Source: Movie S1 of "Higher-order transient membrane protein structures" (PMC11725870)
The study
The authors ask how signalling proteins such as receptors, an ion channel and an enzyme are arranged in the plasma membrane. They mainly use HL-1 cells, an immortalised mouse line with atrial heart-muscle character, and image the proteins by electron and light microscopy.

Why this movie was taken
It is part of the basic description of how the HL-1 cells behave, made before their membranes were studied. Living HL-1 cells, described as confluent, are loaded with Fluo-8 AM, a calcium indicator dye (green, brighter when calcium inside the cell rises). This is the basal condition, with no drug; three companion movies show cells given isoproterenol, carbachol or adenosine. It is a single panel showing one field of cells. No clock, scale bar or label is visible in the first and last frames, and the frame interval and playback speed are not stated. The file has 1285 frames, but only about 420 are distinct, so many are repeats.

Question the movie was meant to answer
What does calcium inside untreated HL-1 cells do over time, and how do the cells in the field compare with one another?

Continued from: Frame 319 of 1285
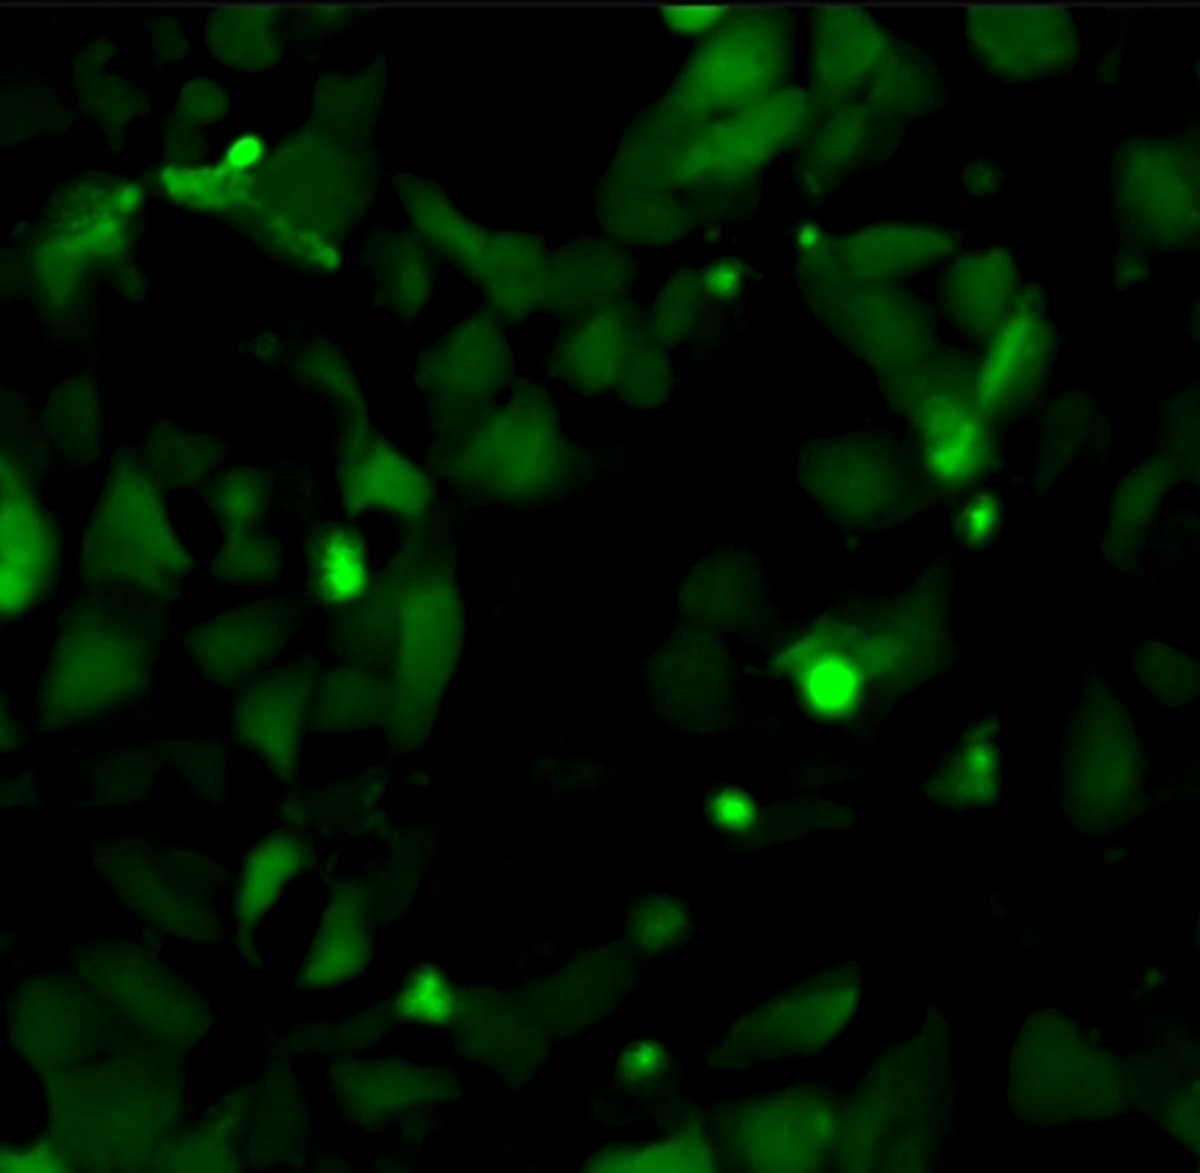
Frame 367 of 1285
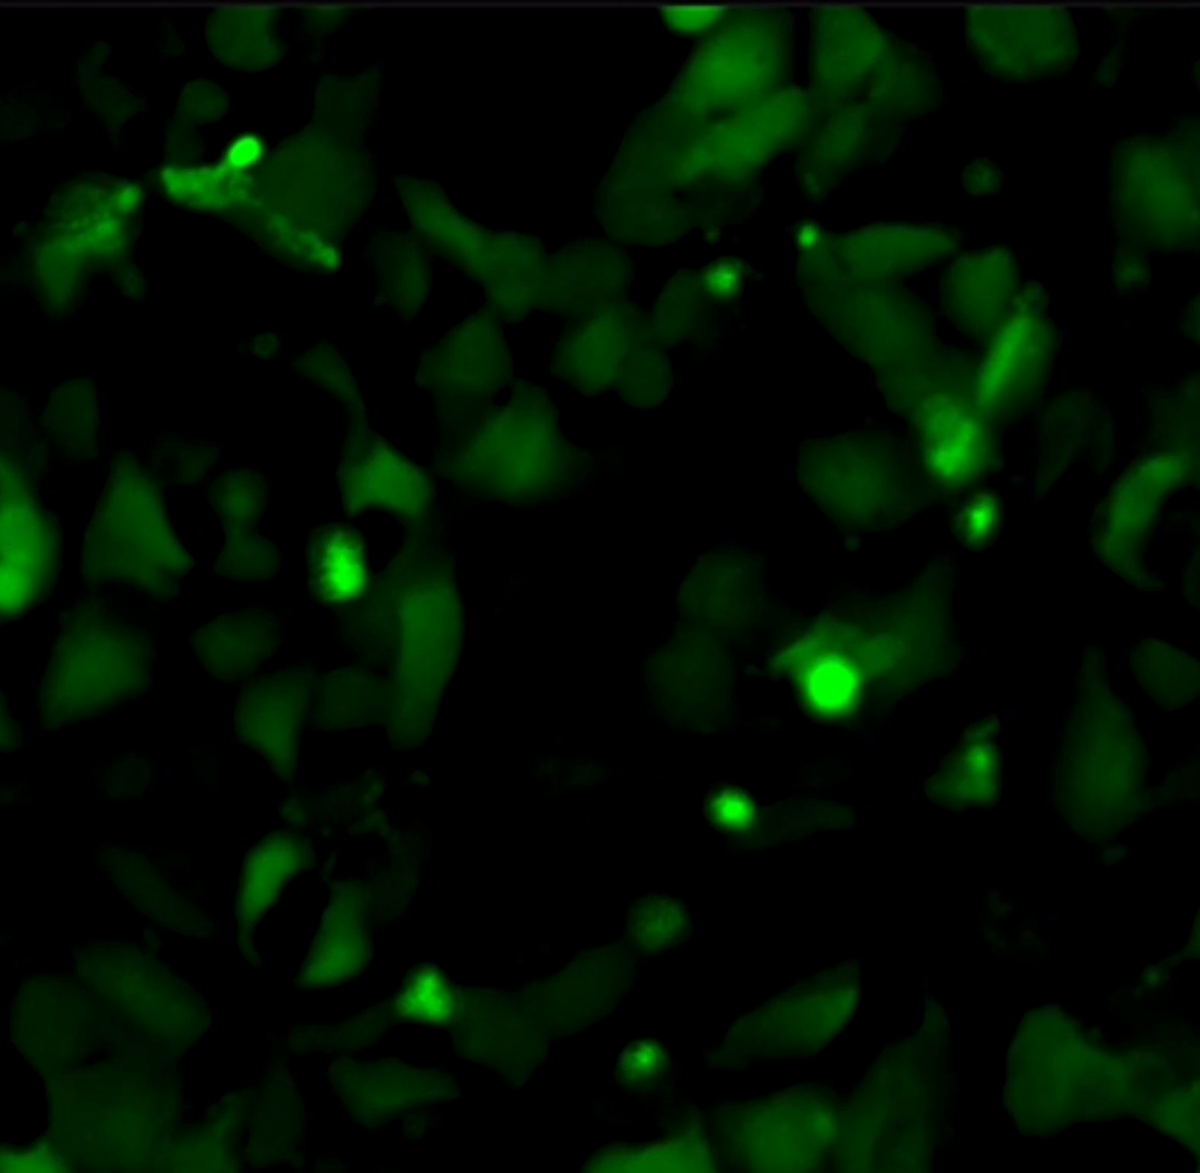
The HL-1 cells finish recovering, and then a fourth spontaneous calcium rise begins on one side of the field. The crescent-shaped cell brightens abruptly after its long decline, along with a neighbour above it, the pear-shaped cell below and the lower-right group, where very faint cells appear too. The cells around the left-hand pair, in the upper-left corner and along the lower left are still dim, so this frame catches the field partly fired.

The right-edge cells have now led all four rises. That repeated lead fits excitation entering from the right, perhaps from a pacemaker beyond the field, and passing through gap junctions, though locally faster pacemaking could give the same order. In stable HL-1 clones, the natural pacemaker was always found at the edge of the monolayer [PMC3938655], which makes a source outside this field plausible.

The bright central cells have fallen by roughly a sixth to a quarter since the last note and have not yet begun to rise, so they are waiting with the left side.

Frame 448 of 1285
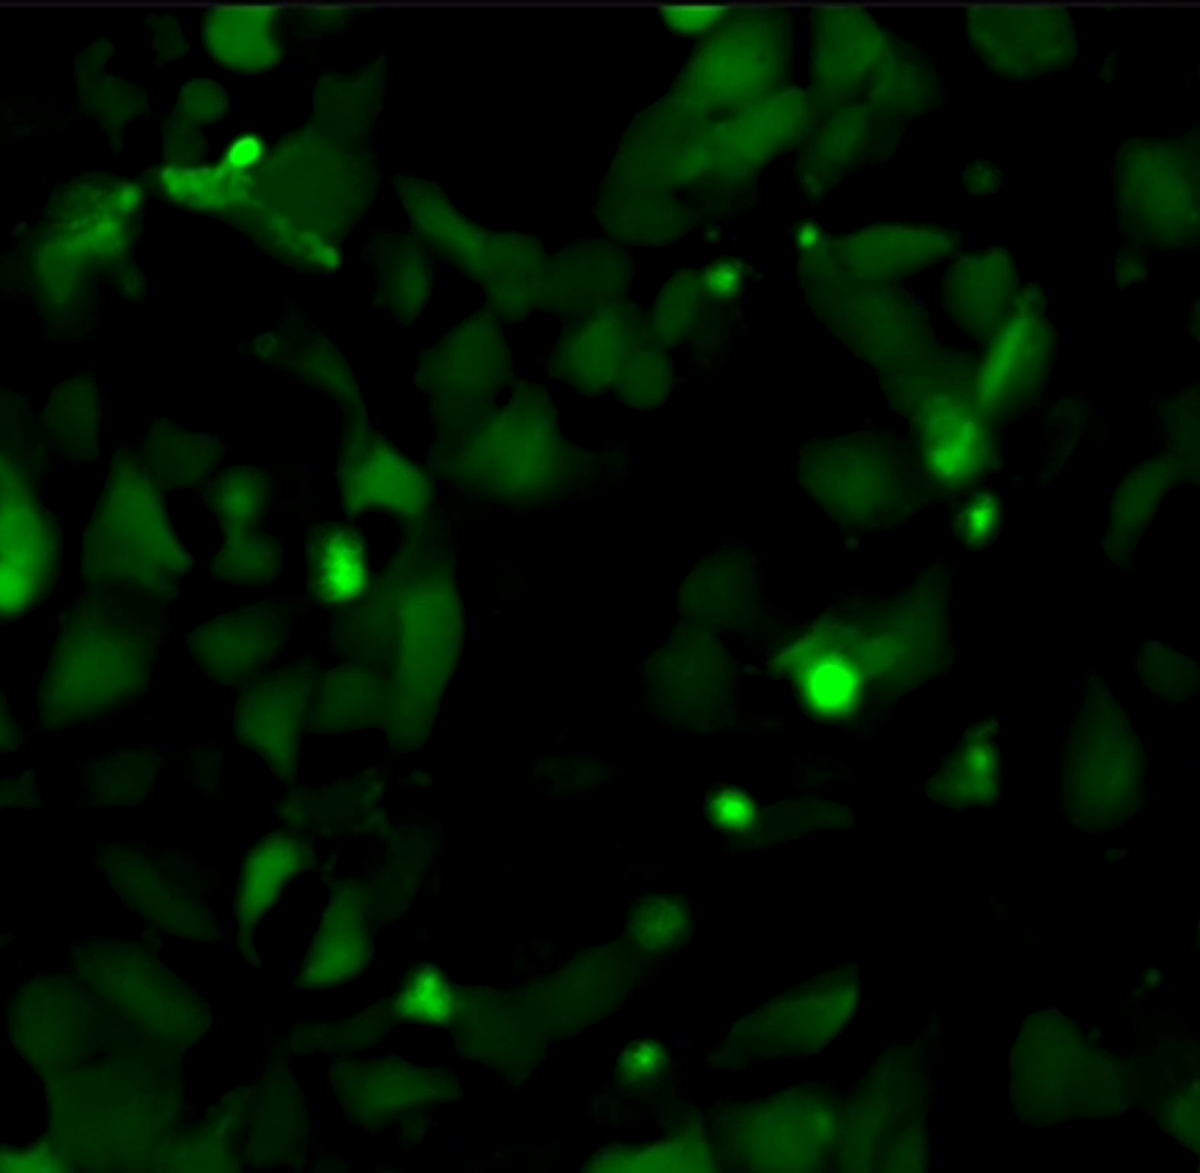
The fourth calcium rise reaches the rest of the responsive HL-1 cells, and then both sides recover without firing again. Soon after the right-edge group fired, Fluo-8 signal jumps around the left-hand pair, in the upper-left corner and in the long lower-left cells, while very dim cells emerge in the gaps between them. This completes a right-to-left order and strengthens the case for a wave entering from the right through gap junctions, although a faster independent rhythm on the right could still lead.

The rise takes only a small part of the interval and the fall takes most of it, as expected if release is brief and SERCA and exchanger removal is slower. By now the crescent-shaped and pear-shaped cells are dim, while many left-hand cells remain partly raised. Their earlier firing explains some of this, but clearance may differ too.

At the left edge of the central cluster, a slender extension also brightens and fades, so some brighter cells probably carry small transients that their baseline partly hides.

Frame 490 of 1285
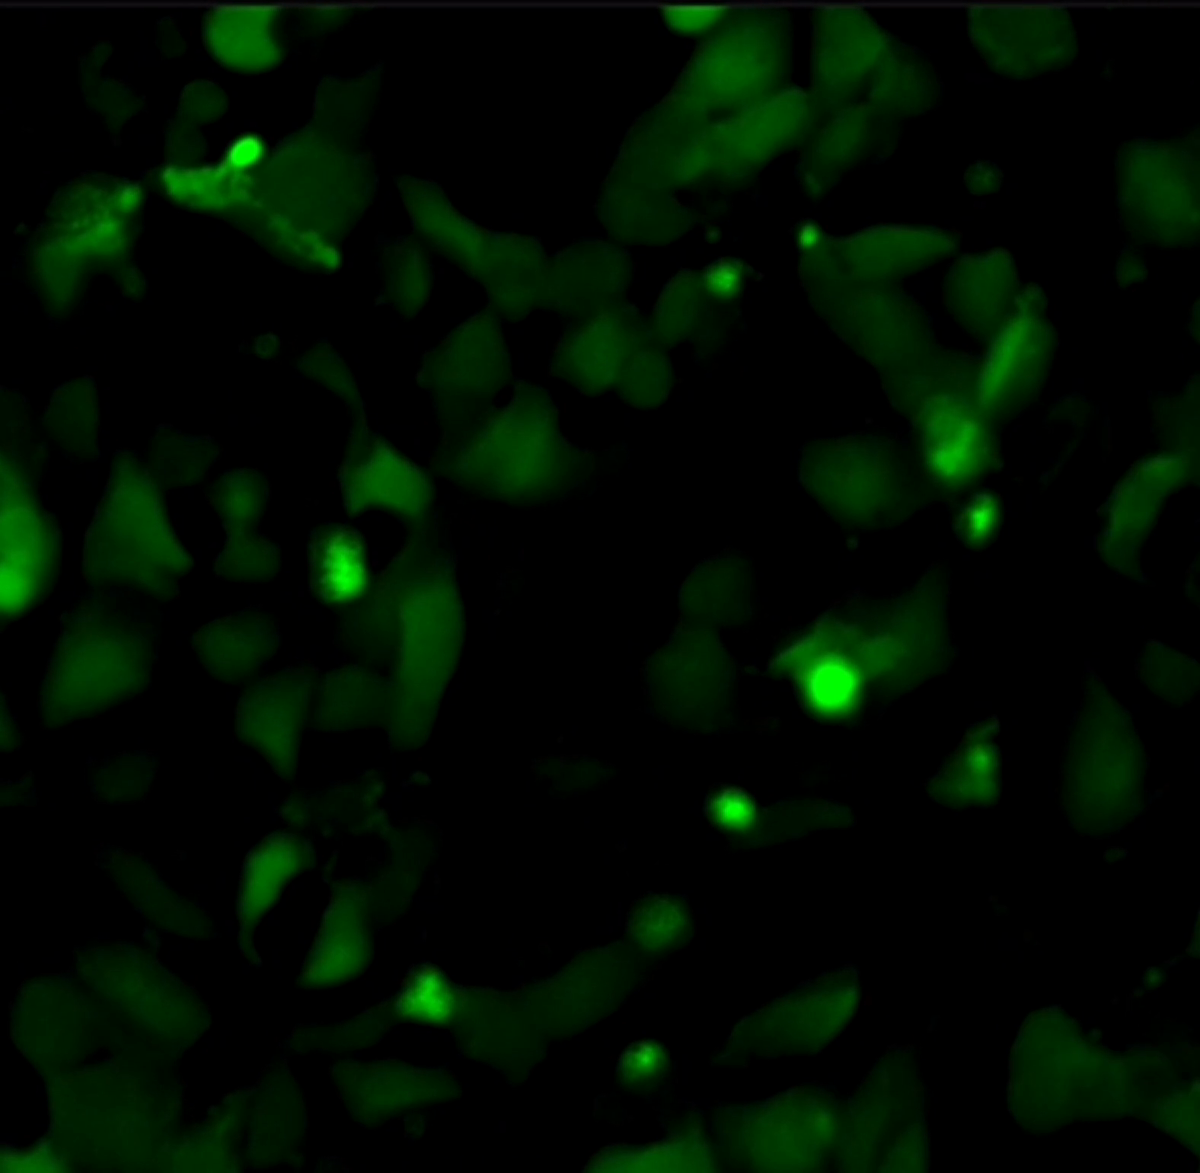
The HL-1 cells complete recovery from the fourth calcium rise, and a fifth then starts at the right edge. Fluo-8 signal drains slowly from the left-hand cells, the upper-left corner and the bottom-left cells, and the faintest cells sink almost into the dark. Only at the end does the crescent-shaped cell jump in brightness, its thin margins becoming visible again, together with the lower-right group.

The pear-shaped cell between them has only just begun to brighten and all the left-hand responders are still dim, so this frame catches an earlier stage of firing than the start of the fourth rise did. The right edge has now led all five rises, which strengthens the case for a stable leading site there or just outside the field. The separated right-edge groups start almost together, so excitation probably arrives along a broad front, though separate pacemakers remain possible. The bright central cells have kept fading and have not yet joined.

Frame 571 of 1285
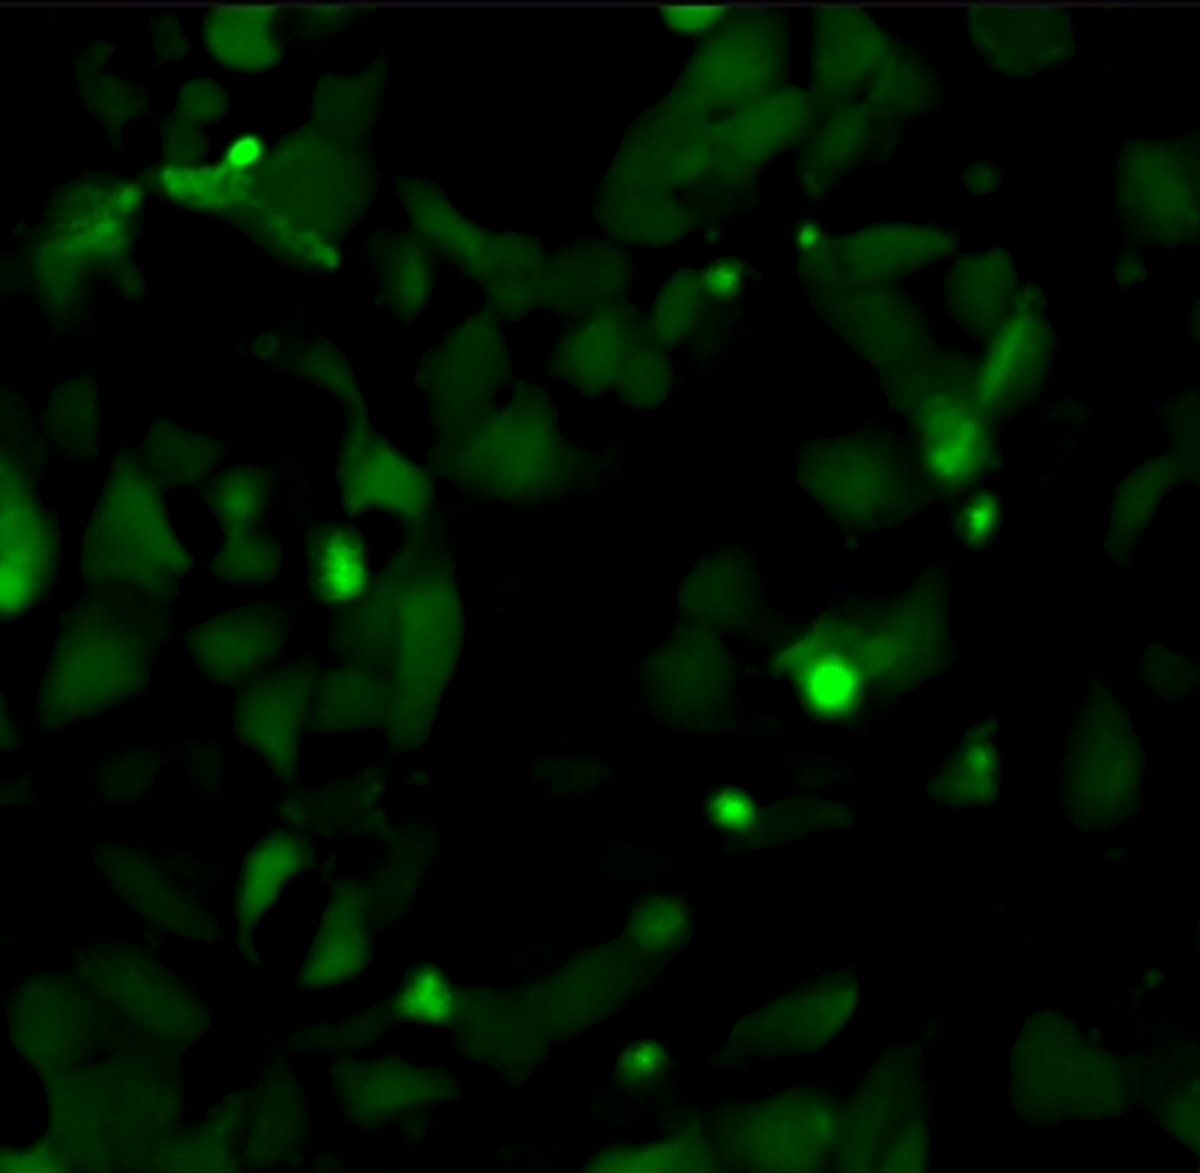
The fifth calcium rise spreads from the right edge to the other responsive HL-1 cells, which then spend the rest of the interval recovering. Fluo-8 signal jumps around the left-hand pair, in the upper-left corner and along the lower left soon after the right edge fired, and the pear-shaped cell brightens too. The right-first order is therefore repeated once more, as expected if excitation passes through gap junctions from a stable leading site, although faster local pacemaking still fits.

The crescent-shaped cell is already dim, while many left-hand cells remain slightly above their level before firing. Clearance fills most of the cycle, so calcium removal and store refilling may help limit the firing rate, though the pacemaker could set it alone.

The slender extension nearly doubles in brightness, and the adjoining central cells rise modestly. Very faint cells appear briefly nearby, then fall below visibility. Even the compact bright cell beside the pair steps up by about 6% and then fades below its earlier level, so it may carry a small transient on a high, slowly falling baseline; signal from its neighbours could also cause so small a step.

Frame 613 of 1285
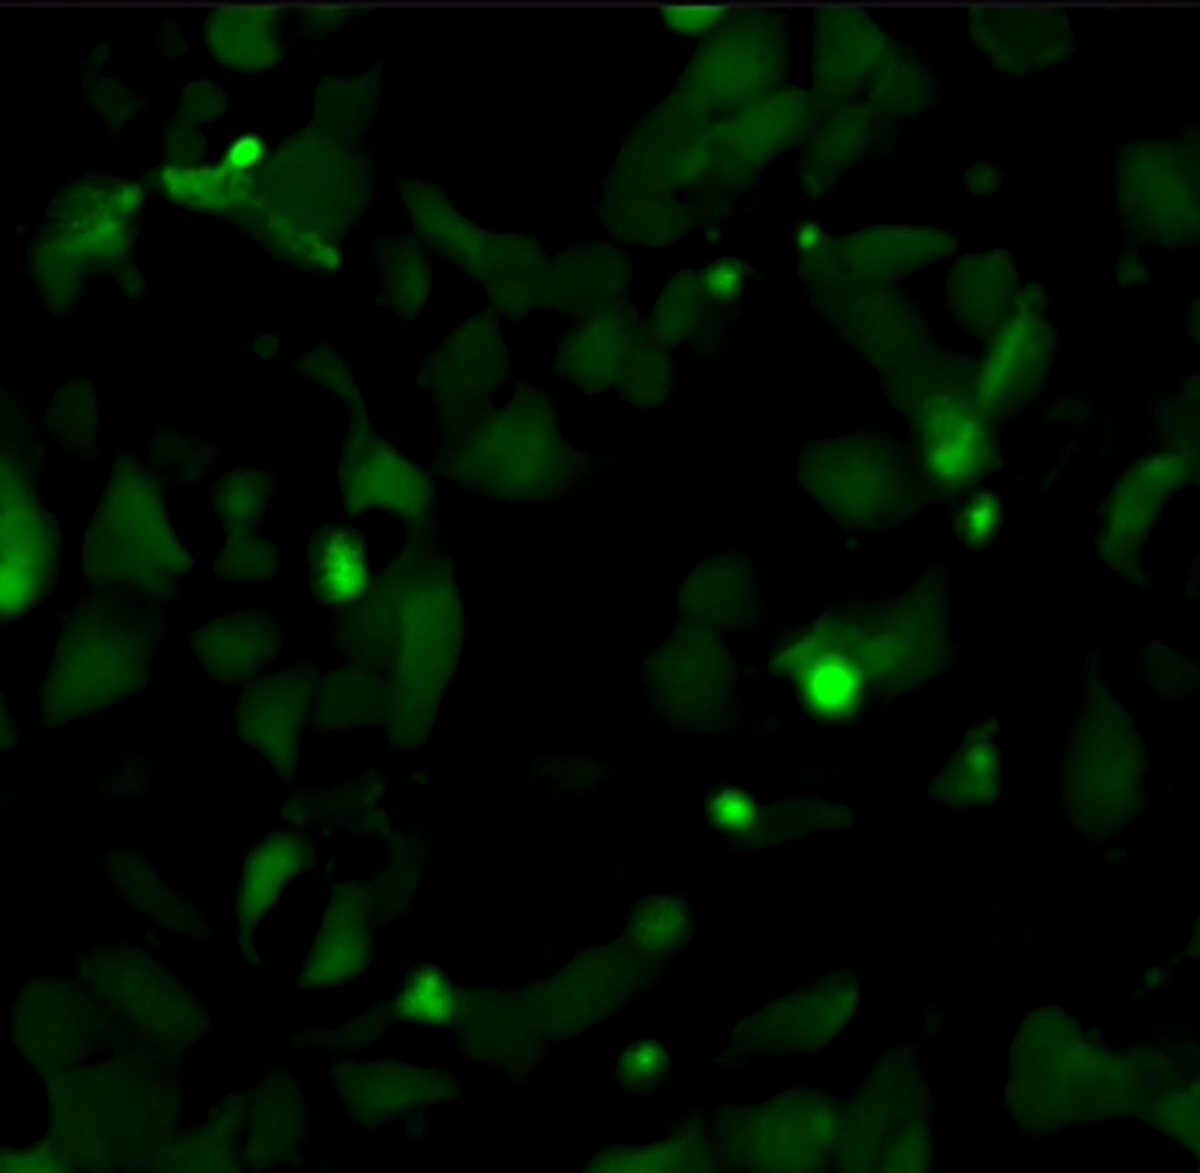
The responsive HL-1 cells finish clearing the fifth calcium rise, and a sixth then begins at the right edge. Fluo-8 signal drains from the left-hand cells, the upper-left corner and the bottom-left cells, and the slender extension of the central cluster fades. Only at the end do the crescent-shaped cell and the lower-right group brighten, while the left side stays dim.

The pear-shaped cell is probably just starting: its tip and thin margins become visible before its centre brightens much, consistent with the cytosol leading the nucleus. A faint, thin cell beside the crescent-shaped one also emerges.

The last three right-edge rises begin at nearly equal spacings, about 123 movie frames apart. That regularity, with the same leading side, suggests a steady pacemaker more than randomly timed store release, though the spontaneous release of calcium stores can itself be rhythmic. Without a known frame interval, no beating rate follows. The compact bright cell beside the pair loses a little signal along with the rest.

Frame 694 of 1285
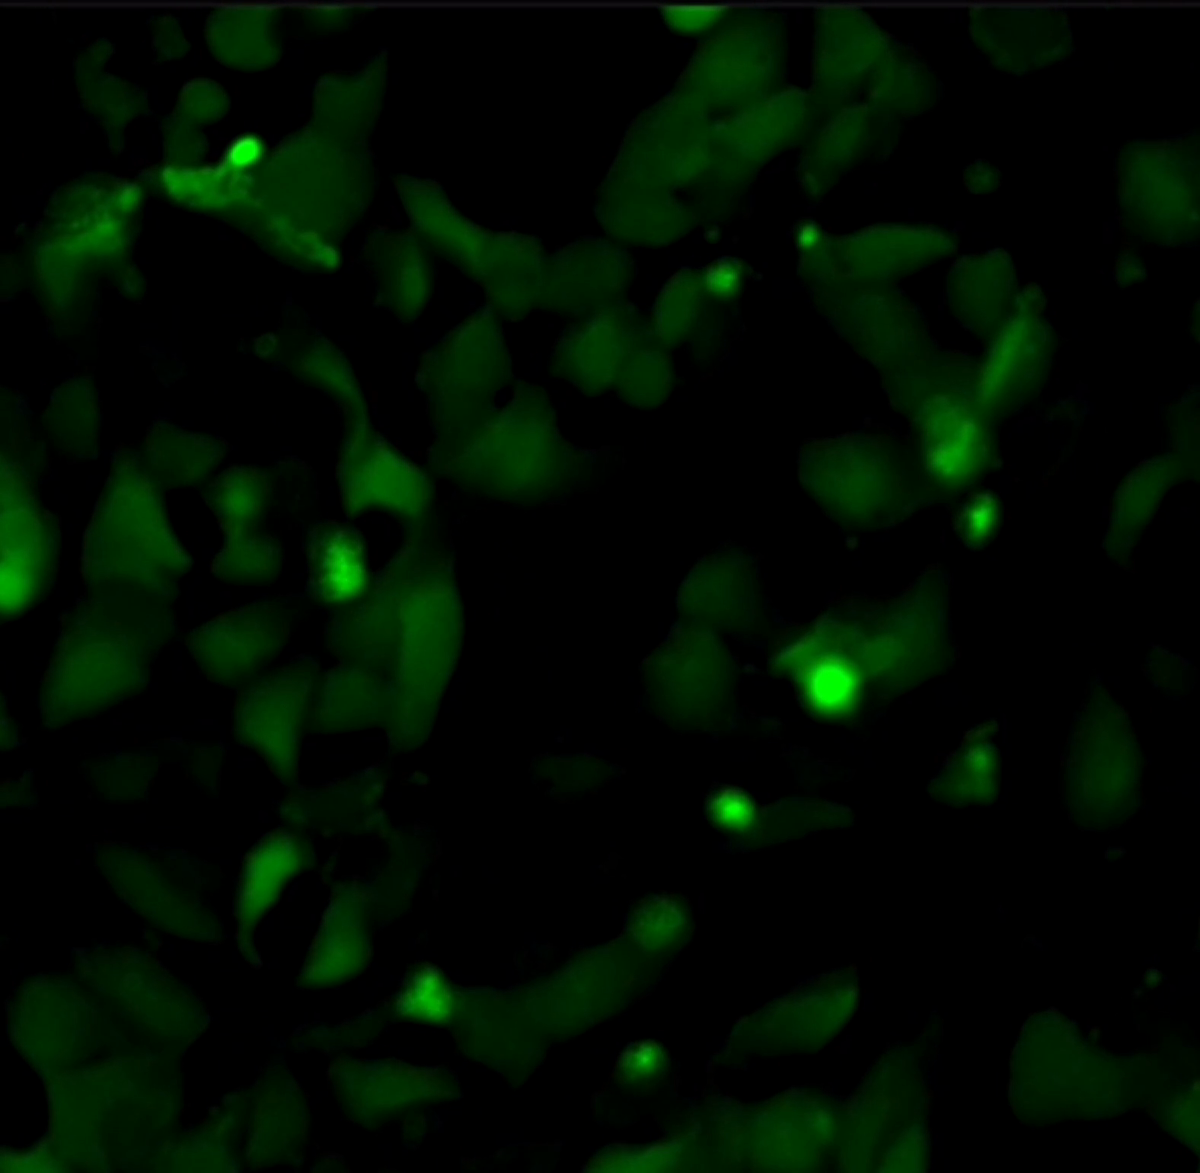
The sixth calcium rise crosses the field quickly, and the responsive HL-1 cells then spend the rest of the interval clearing it, with no further firing. Shortly after the right-edge cells fired, Fluo-8 signal jumps around the left-hand pair, in the upper-left corner and along the lower left. This is the sixth successive rise with the right side leading, as expected of excitation passing through gap junctions from a stable leading site, although faster local pacemaking is still not excluded.

The slender extension, its cell body and the adjoining central cells brighten together and then fade. Very faint material around the extension's tip appears only near the peak, probably thin or poorly loaded cells that help bridge the apparent gaps.

By the end, the crescent-shaped cell is dim, while many left-hand cells remain above their level before firing. The crescent-shaped cell, the paired cells and the upper-left corner all stay above half height for a similar time, about 60 to 70 movie frames, so the left's later start explains part of the difference. The slender extension stays raised longer, so SERCA or exchanger removal may be slower there, though dye differences could contribute.

